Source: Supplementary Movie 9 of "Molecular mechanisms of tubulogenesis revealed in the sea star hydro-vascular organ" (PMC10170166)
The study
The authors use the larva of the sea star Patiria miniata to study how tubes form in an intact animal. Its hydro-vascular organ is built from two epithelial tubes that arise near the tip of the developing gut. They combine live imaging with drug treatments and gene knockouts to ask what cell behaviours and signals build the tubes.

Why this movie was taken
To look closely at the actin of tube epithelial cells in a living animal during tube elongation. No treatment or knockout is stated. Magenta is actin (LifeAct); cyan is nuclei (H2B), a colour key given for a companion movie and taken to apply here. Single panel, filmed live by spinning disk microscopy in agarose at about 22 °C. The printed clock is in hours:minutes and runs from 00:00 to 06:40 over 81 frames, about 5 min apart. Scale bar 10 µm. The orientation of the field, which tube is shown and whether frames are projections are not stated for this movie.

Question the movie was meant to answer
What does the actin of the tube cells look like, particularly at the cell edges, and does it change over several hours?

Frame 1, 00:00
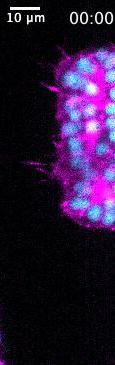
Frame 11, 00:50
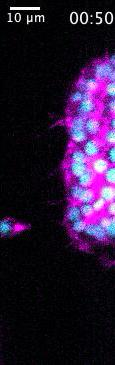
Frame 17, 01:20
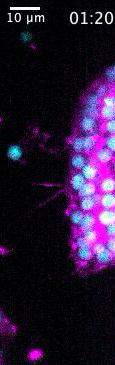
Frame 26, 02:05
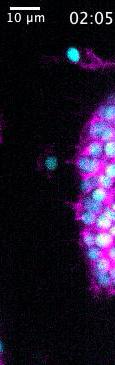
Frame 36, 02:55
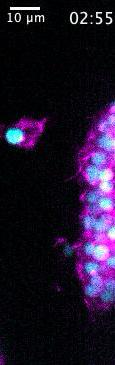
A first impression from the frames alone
Transient two-sided actin bridge between the tube's leading corner and a mesenchyme-like cell. Seen: the tube corner extends a thin process from a dense actin point at 01:40. By 01:50 a continuous bridge meets the other cell's tapered arm, and the wall's actin is drawn to a point. By 02:05 it is gone. Inference: adhesion, signalling or brief traction between migratory cells and the growing end. The background mentions no such partner.

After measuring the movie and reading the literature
Growing tube briefly joined to passing wandering cells
In one living sea star larva, thin actin processes from a growing tube twice appeared to join a passing body-cavity cell for a few frames and then parted; whether they truly touch, and what it does, is untested.

What could not be tested comes first. There is no z-stack, no second membrane colour, no cutting and no removal of cells. True contact, force and function are therefore inferred or open.

The hydro-vascular tube of the sea star larva grows backwards through a cavity in which single mesenchyme-like cells wander. The paper shows tube filopodia in this movie and takes them as a sign of active migration. Did one join a passing cell?

In the image, yes. A faint process left the tube's lower corner at frame 20, before the cell was near. At 01:40 it had a bright root and a free end. It reached the cell at 01:45. At 01:50 a broad arm of the cell lay along it, and at 01:55 they were still joined. By 02:00 the join had gone with the cell still in view. Actin in the gap was 27-36 grey levels while joined and 5-8 before and after, above every null path in the same frames. Movie 10 shows the same event, but it is the same recording.

A second tube process reached another cell at frames 72-73 (gap 17-19, against 5-8 in the frames around it). The null there was too lax to help. That makes two clear joins, in roughly 8 cells that come near the tube, in one larva (rough count). The one independent movie, Movie 3, gives an ambiguous pairing in which the test also passed a frame without a visible join. So there is no clear repeat.

Several measurements go against a grander reading. The bright point on the wall predates contact, the nearest tube nucleus moved away from the cell, and the tube end did not change its advance for long. One small leftward shift of the root at 01:50 is the only hint of a pull. Nor does the cell reliably pause: the first moved 6 um while still joined, the second stayed slow after its join had gone, and an unjoined cell was equally slow.

The main rival is overlap at different depths, 20-25%. The fading of nuclei in mid-field suggests a thin section, which argues against it.

I found no description of the join in the paper; Fig. 2i shows free filopodia only. The nearest paper I opened is the fly renal tubule, whose tip cells make transient filopodial contacts with muscle. What is left as new is narrow: two brief apparent joins to wandering cells, probably real contact, of unknown meaning.

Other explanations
1. Overlap at different depths (about 20-25%). FOR: 3 um z-steps are stated for the elongation movies, Movies 5-8 are maximum projections, and this movie's projection is not stated. AGAINST: the join follows the moving cell over three frames, both sides change shape, the nucleus fades in mid-field, and there is a second case.
2. A tube cell leaving by epithelial-to-mesenchymal transition and still tethered, as in the paper's Fig. 1g and 2b (under 3% here). AGAINST: the cell enters from the left edge at f20, about 24 um from the wall.
3. Traction, either way (about 5%). FOR: one-frame leftward shift of the root (1.3 um) and a 2-px dip of the tube end at f23. AGAINST: corner nucleus moves away from the cell, root precedes contact, no lasting change in advance. A small force is not excluded.
4. Specific signalling contact, cytoneme-like (under 10%, a subset of contact). FOR: paired processes. AGAINST or missing: no signalling readout; no consistent pause; most tube processes have no partner.
5. Retraction fibre left by the cell (under 5%). AGAINST: the tube process is there before the cell arrives (f20-21).
6. Noise or display scaling: rejected for f22-24 by the null test.

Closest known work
PMC3898071 (passages opened), nearest: Drosophila renal tubule tip cells use filopodia to make transient contacts of about 30 min with alary muscles and lack basement membrane; the contacts anchor the tubule. Same: distal end of an elongating tube, filopodia, brief contact. Different: here the partner is a free wandering cell, the join is shorter, and no load is seen. Left as new: two apparent joins to wandering cells in a sea star larva, function unknown.
PMC10170166 (source, opened): tube filopodia and EMT cells; no join noted.
PMC10396339 (passages opened): immune-like mesenchyme of P. miniata, suggested to originate from the right coelom; a possible identity for the partner, no contact data.
PMC9521734 (passages opened): cites Miller 1995 (thin filopodia in sea urchin gastrulation) and Hardin 1988/1990 (secondary mesenchyme); those were not opened. Background knowledge, not tested: filopodial probing by echinoderm mesenchyme is long known.
PMC5565369 (abstract only): cytoneme-mediated contacts.

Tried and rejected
Pause at contact: my first reading, dropped. The first cell moved 6.3 um in f23-24 while joined; the second stayed slow (1.2-1.3 um per frame) for f73-75, past its join, and took its 7 um step only at f75-76; an unjoined cell also moved 0.5-1.1 um per frame. Traction: no sustained pull. Movie 10 as independent support: rejected, same recording. Movie 3: path minima 18.1 (f25, no join seen), 19.5 (f27), 12.9 (f28), 17.8 (f29) against null 95th percentiles 15.9, 16.4, 14.1, 17.0; a frame without a visible join also passes and f28 fails, so the test does not discriminate there. EMT tether: rejected for this cell. Other possible contacts (f19, f33, f37, f61) by eye only, not counted. A chance-meeting rate was not computed: cells fade in and out and identities are uncertain. Null limits: some null paths may cross other cells (raising it), and the second event's null lies in darker background than the tube edge (lowering it).

